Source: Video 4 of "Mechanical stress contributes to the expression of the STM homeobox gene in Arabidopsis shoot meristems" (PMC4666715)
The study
The authors work on the shoot apical meristem of Arabidopsis, the growing tip that makes the aerial organs. They ask whether mechanical stress, tissue folding and the hormone auxin relate to expression of the meristem gene STM, using reporter lines, compression, ablation and drug treatments.

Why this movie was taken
It is one of the local mechanical perturbation tests. A few cells of a living meristem are ablated (pulsed UV laser, according to the Figure 5F legend), which is predicted to change the stress pattern around the site. Plants were grown in vitro on NPA, an auxin transport inhibitor, to give naked meristems, then moved to NPA-free medium. Green is GFP from pBOUND>>GFP, an ethanol-inducible two-part reporter driven by 4.4 kb of sequence upstream of STM (WS-4 ecotype). Red dots are plastid autofluorescence. Other colours are not explained in the paper. Single panel, confocal, 5 frames, labelled from "Before" to t41h (hours from ablation). Scale bar 10 µm.

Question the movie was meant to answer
Does the STM promoter reporter signal change after a local ablation, and if so, when and where?

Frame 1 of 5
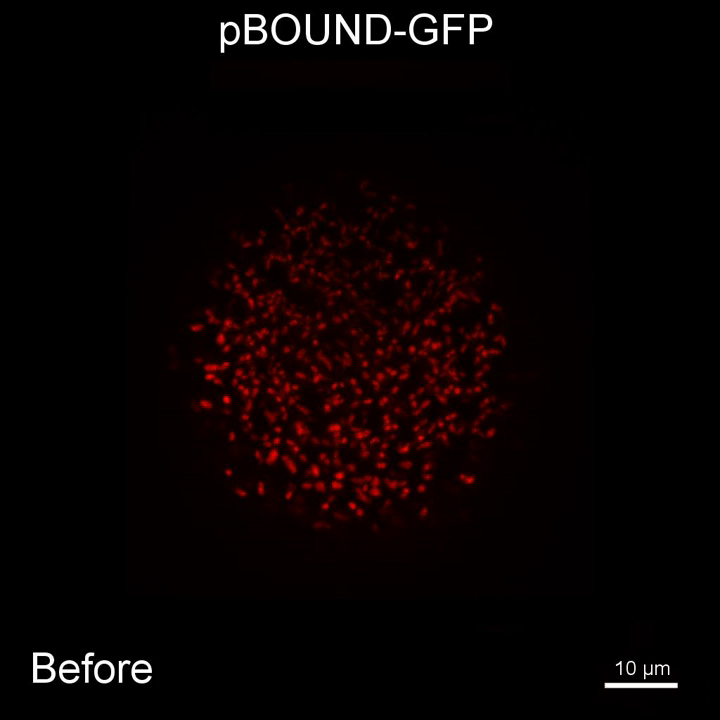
The shoot apical meristem is a dome of small dividing cells under tension in its outer walls, thought to come from turgor of the tissue beneath. The homeodomain protein STM keeps these cells undifferentiated; in other work its expression is often strongest in the creases that separate new organs from the dome. Organs normally start where PIN transporters concentrate auxin. NPA blocks that transport, so this meristem is a smooth, roughly round dome about 45 µm across with no visible primordia or folds.

Killing a few cells should remove their load-bearing contribution and redirect tension around the gap, which tests whether mechanics can activate the STM promoter fragment. Wounding and altered auxin flow are competing triggers, especially now that NPA has been withdrawn.

Before ablation, the meristem shows no detectable pBOUND>>GFP, only plastid autofluorescence scattered across the dome, with no obvious wound. The lack of reporter fits a dome without boundaries, but does not mean that endogenous STM is off: this fragment may report only part of its expression, and GFP also requires ethanol induction, whose timing is not given. The plastids outline the living tissue and look larger and brighter along one flank, perhaps because cells there are more differentiated, or simply because of the dome's tilt.

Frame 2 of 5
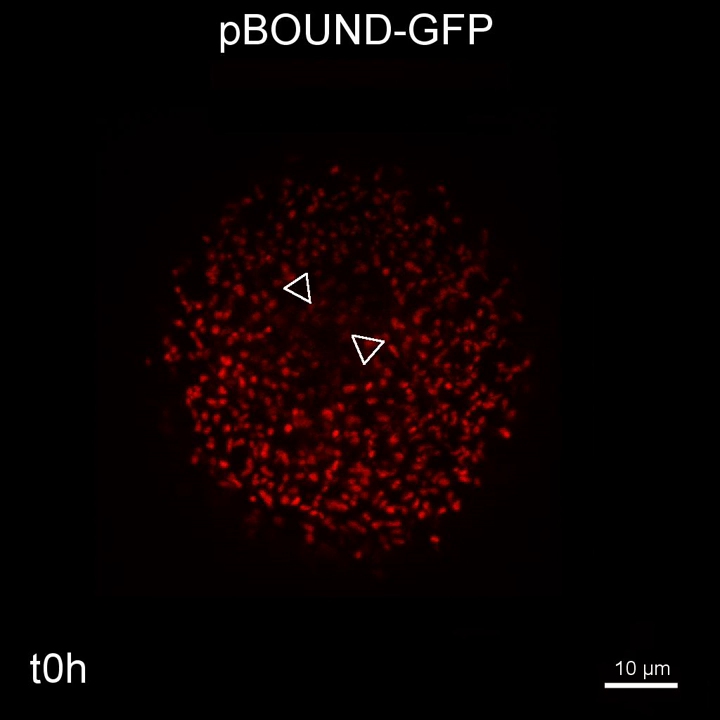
The ablation has just killed or damaged a small group of cells near the summit of the dome. Plastid autofluorescence has faded to a few dim spots in a patch roughly 10-15 µm across, between and around the arrowheads that presumably mark the site, while surrounding cells keep bright plastids. That patch is only a few meristem cells wide, though bleaching by the laser could extend the loss beyond the dead cells.

Once dead cells lose turgor and their walls are breached, tension in the outer walls should be redirected around the gap almost at once. In other work on this meristem, microtubules turn circumferential around such wounds, and the auxin exporter PIN1 starts to shift within 2 h and ends up facing away from them, even in NPA-treated apices (PMC2957402). So a mechanical and an auxin change would be expected together. Neither is visible here.

No pBOUND>>GFP is detectable, even beside the wound. This makes a useful baseline but no test yet, because transcription through the two-part system and GFP maturation take hours. The surviving tissue has neither swollen nor grown: its plastids keep almost the same spacing as before ablation. The dome looks wider, about 50 µm against 45, because more of the flank has been imaged.

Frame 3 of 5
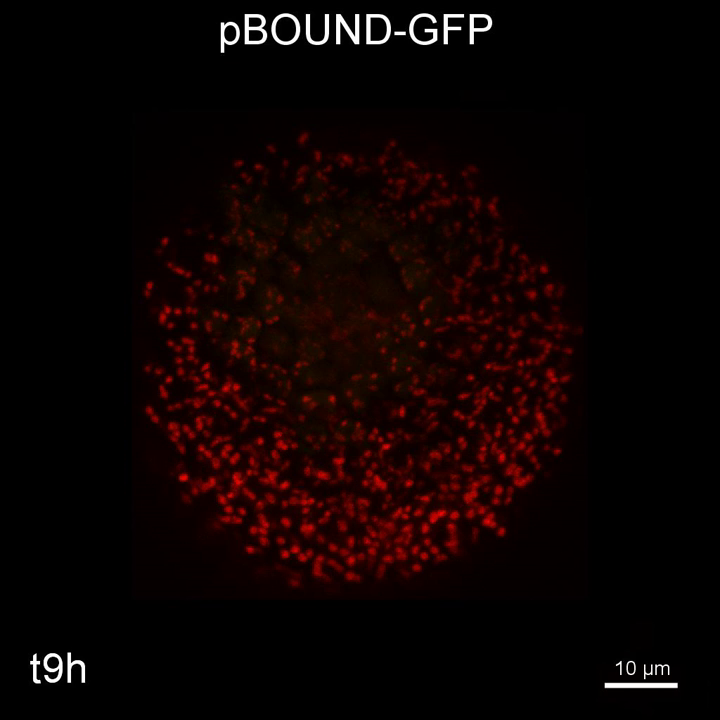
Cells well beyond the first plastid-poor patch are now damaged, and the STM promoter fragment is not yet detectably active. By 9 h a very faint signal fills cell-shaped patches throughout a zone about 30 µm across, as strongly in the ablated centre as in the cells around it. It appears in the reporter and plastid channels together, whereas GFP should stay mainly in its own, so it is more likely broad autofluorescence from injured or dying cells, for example from oxidised phenolics, than pBOUND>>GFP. A little true GFP beneath it cannot be excluded. Nine hours should allow AlcR to be made, activated by ethanol and drive GFP, but the ethanol timing is unknown.

Cells in this zone also have dimmer plastids than the rest of the dome. The injury is therefore at least twice as wide as the patch seen just after the laser, either because the pulse hurt more cells than it bleached or because damage spread.

The flanks outside the zone keep bright plastids and carry no signal. Plastid spacing there suggests only about 5% linear expansion since ablation, so the living tissue is growing slowly; most of the apparent widening of the dome, to about 60 µm, comes from imaging further down the flank.

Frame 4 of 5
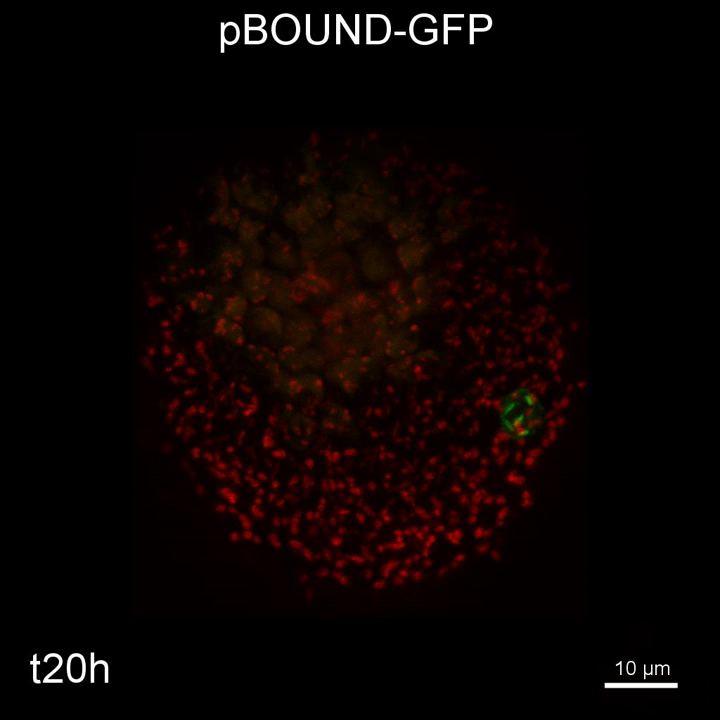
The cells around the ablation site are dying, and one living cell on the flank has probably switched on the STM promoter fragment. In the injured zone the signal has nearly doubled since 9 h and fills whole cell bodies, including the ablated centre, across about 35-40 µm. It rises in the reporter and plastid channels together, as expected of broad autofluorescence from oxidised phenolics and dead cytoplasm rather than GFP. The patches match those at 9 h cell for cell over much of the zone, so the injury has mostly deepened in the same cells instead of sweeping outward.

One flank cell, 6-7 µm across and about 10-15 µm beyond this zone, now shows a signal almost confined to the reporter channel, around its rim and in internal bars 1-2 µm long. That spectrum separates it from the dying cells and makes pBOUND>>GFP likely, although it is one cell among negative neighbours. Its distance from the dead tissue means that direct contact with the wound is not required. Redirected tension, diffusing wound signals or auxin could all reach it.

The visible dome stays about 60 µm wide, but plastids in the uninjured part have moved apart by roughly 8% in 11 h. The surviving tissue is therefore still expanding.

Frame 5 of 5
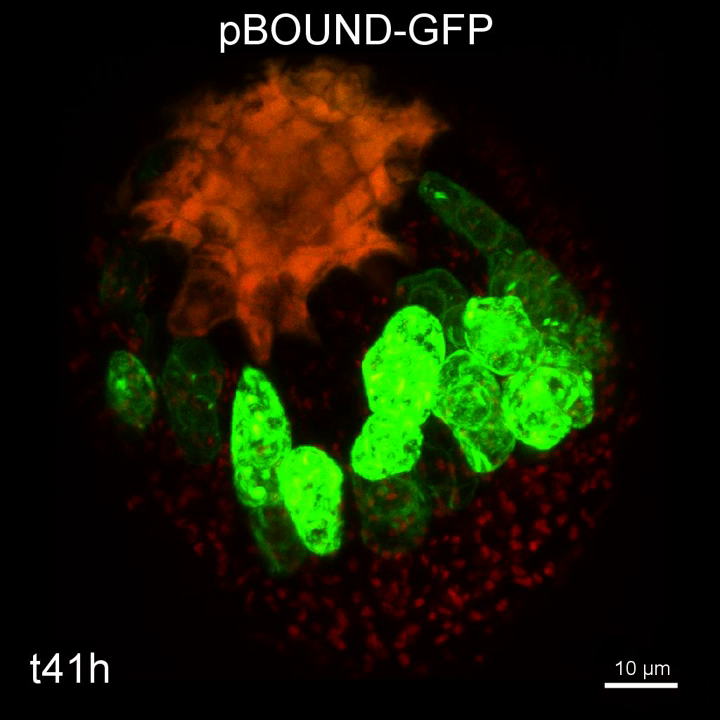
The STM promoter fragment is now strongly active in living cells on the side of the wound facing the rest of the dome. About 15-20 cells carry pBOUND>>GFP in an incomplete, patchy arc one to three cells deep, strongest on the flank of the single positive cell at 20 h. The arc nearly reaches the visible margin on both flanks, while the side of the dome opposite the wound stays negative. GFP outlines networks and apparent nuclear rims, so it probably fills the ER; short bright rods may be dense ER strands or small ER bodies. The similar 20 h cell was therefore probably an early responder.

The injured tissue is now an intensely autofluorescent, star-shaped mass about 40 µm wide, little wider than the zone at 20 h, so death has largely stopped spreading. Unlabelled neighbours that still hold plastids bulge into its scalloped edge. The strongest GFP lies mostly 8-30 µm away, so touching the wound is neither sufficient nor necessary.

Many positive cells are 8-20 µm long, against roughly 5-7 µm for cells seen earlier. The dome is about 75-80 µm wide and the dead mass sits nearer its edge, as continued growth of surviving tissue would produce, though tilt or imaging depth could add to this.

Redirected tension fits activation around the wound, but the unlabelled cells at its edge and the long delay also allow for growth, wound signals, or auxin-driven boundary formation after NPA withdrawal.

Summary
The meristem dome is a turgor-loaded tissue in which STM keeps cells undifferentiated. NPA had kept this one free of visible organs and creases, and before ablation it showed no detectable pBOUND>>GFP. At 0 h the laser damaged cells near the summit, leaving a plastid-poor patch 10-15 µm wide. By 9 h faint signal in both channels filled a zone about 30 µm wide, centre included; by 20 h it was nearly twice as strong in largely the same cells, so it was probably autofluorescence from dying tissue. One flank cell outside this zone showed distinct GFP at 20 h. By 41 h the dead tissue was a star-shaped mass about 40 µm wide, and 15-20 living cells in an incomplete arc carried GFP. Plastid spacing shows the surviving tissue expanding by about 5% from 0 to 9 h and 8% from 9 to 20 h; the larger changes in dome outline partly reflect imaging depth. In other work microtubules turn circumferential around such wounds and PIN1 turns away from them, even with NPA (PMC2957402), so stress and auxin cues would overlap; neither was imaged here.

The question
Yes, the reporter changes after ablation. GFP is undetectable before and at 0 h (frames 1-2), and the 9 h signal is better explained by injury (frame 3). One flank cell, 10-15 µm beyond the damage, is positive at 20 h (frame 4). By 41 h a patchy arc lies on the wound side facing the dome, with its brightest cells mostly 8-30 µm from the dead mass, while the side opposite the wound stays negative (frame 5). Onset in most cells falls within the unsampled 20-41 h.

The movie answers when and where partly, and why not at all. It shows one meristem without an unablated control, ethanol timing is unknown, and NPA withdrawal, wound signals and auxin could all contribute. In the companion compression movie the same reporter rises between 24 and 48 h, so deliberate ablation may not be needed for a slow response. In the companion DII-Venus ablation movie the sensor, which is degraded when auxin is sensed, brightens near the wound by 4 h and across most of the dome by 24 h. A fall in auxin could therefore precede promoter activity, though that change is not confined to the wound.

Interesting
1. At 41 h many GFP-positive cells are 8-20 µm long, and several point roughly toward the wound. Circumferential tension could align microtubules and cellulose around the gap and so favour radial growth, or cells may simply expand into freed space. Confidence in the enlargement is moderate to high, because some long profiles may be two overlapping cells; confidence in the orientation is moderate. Test: image membranes and microtubules hourly, with and without oryzalin or in *katanin* mutants.

2. Activation is a mosaic and is set back from the wound. Plastid-bearing, unlabelled cells border much of the dead mass, and bright cells adjoin dim or negative ones. Cells at the edge may be too injured to respond or may lack tension on their free side, or ethanol induction and optical depth may be uneven. Confidence in the pattern is high, in the cause low. Test: a direct STM reporter with a constitutive ethanol-induced control and an auxin sensor.

3. Short GFP-bright rods appear in the 20 h cell and several 41 h cells. ER bodies are induced by wounding and jasmonate in Arabidopsis rosette leaves, but are typically about 10 µm long and 1 µm wide (PMC3947992). The rods at 20 h are only 1-2 µm long, so they could be small ER bodies or dense ER strands. Confidence that these cells are in a defence state is low. Test: an ER-body marker such as NAI2, and jasmonate mutants.

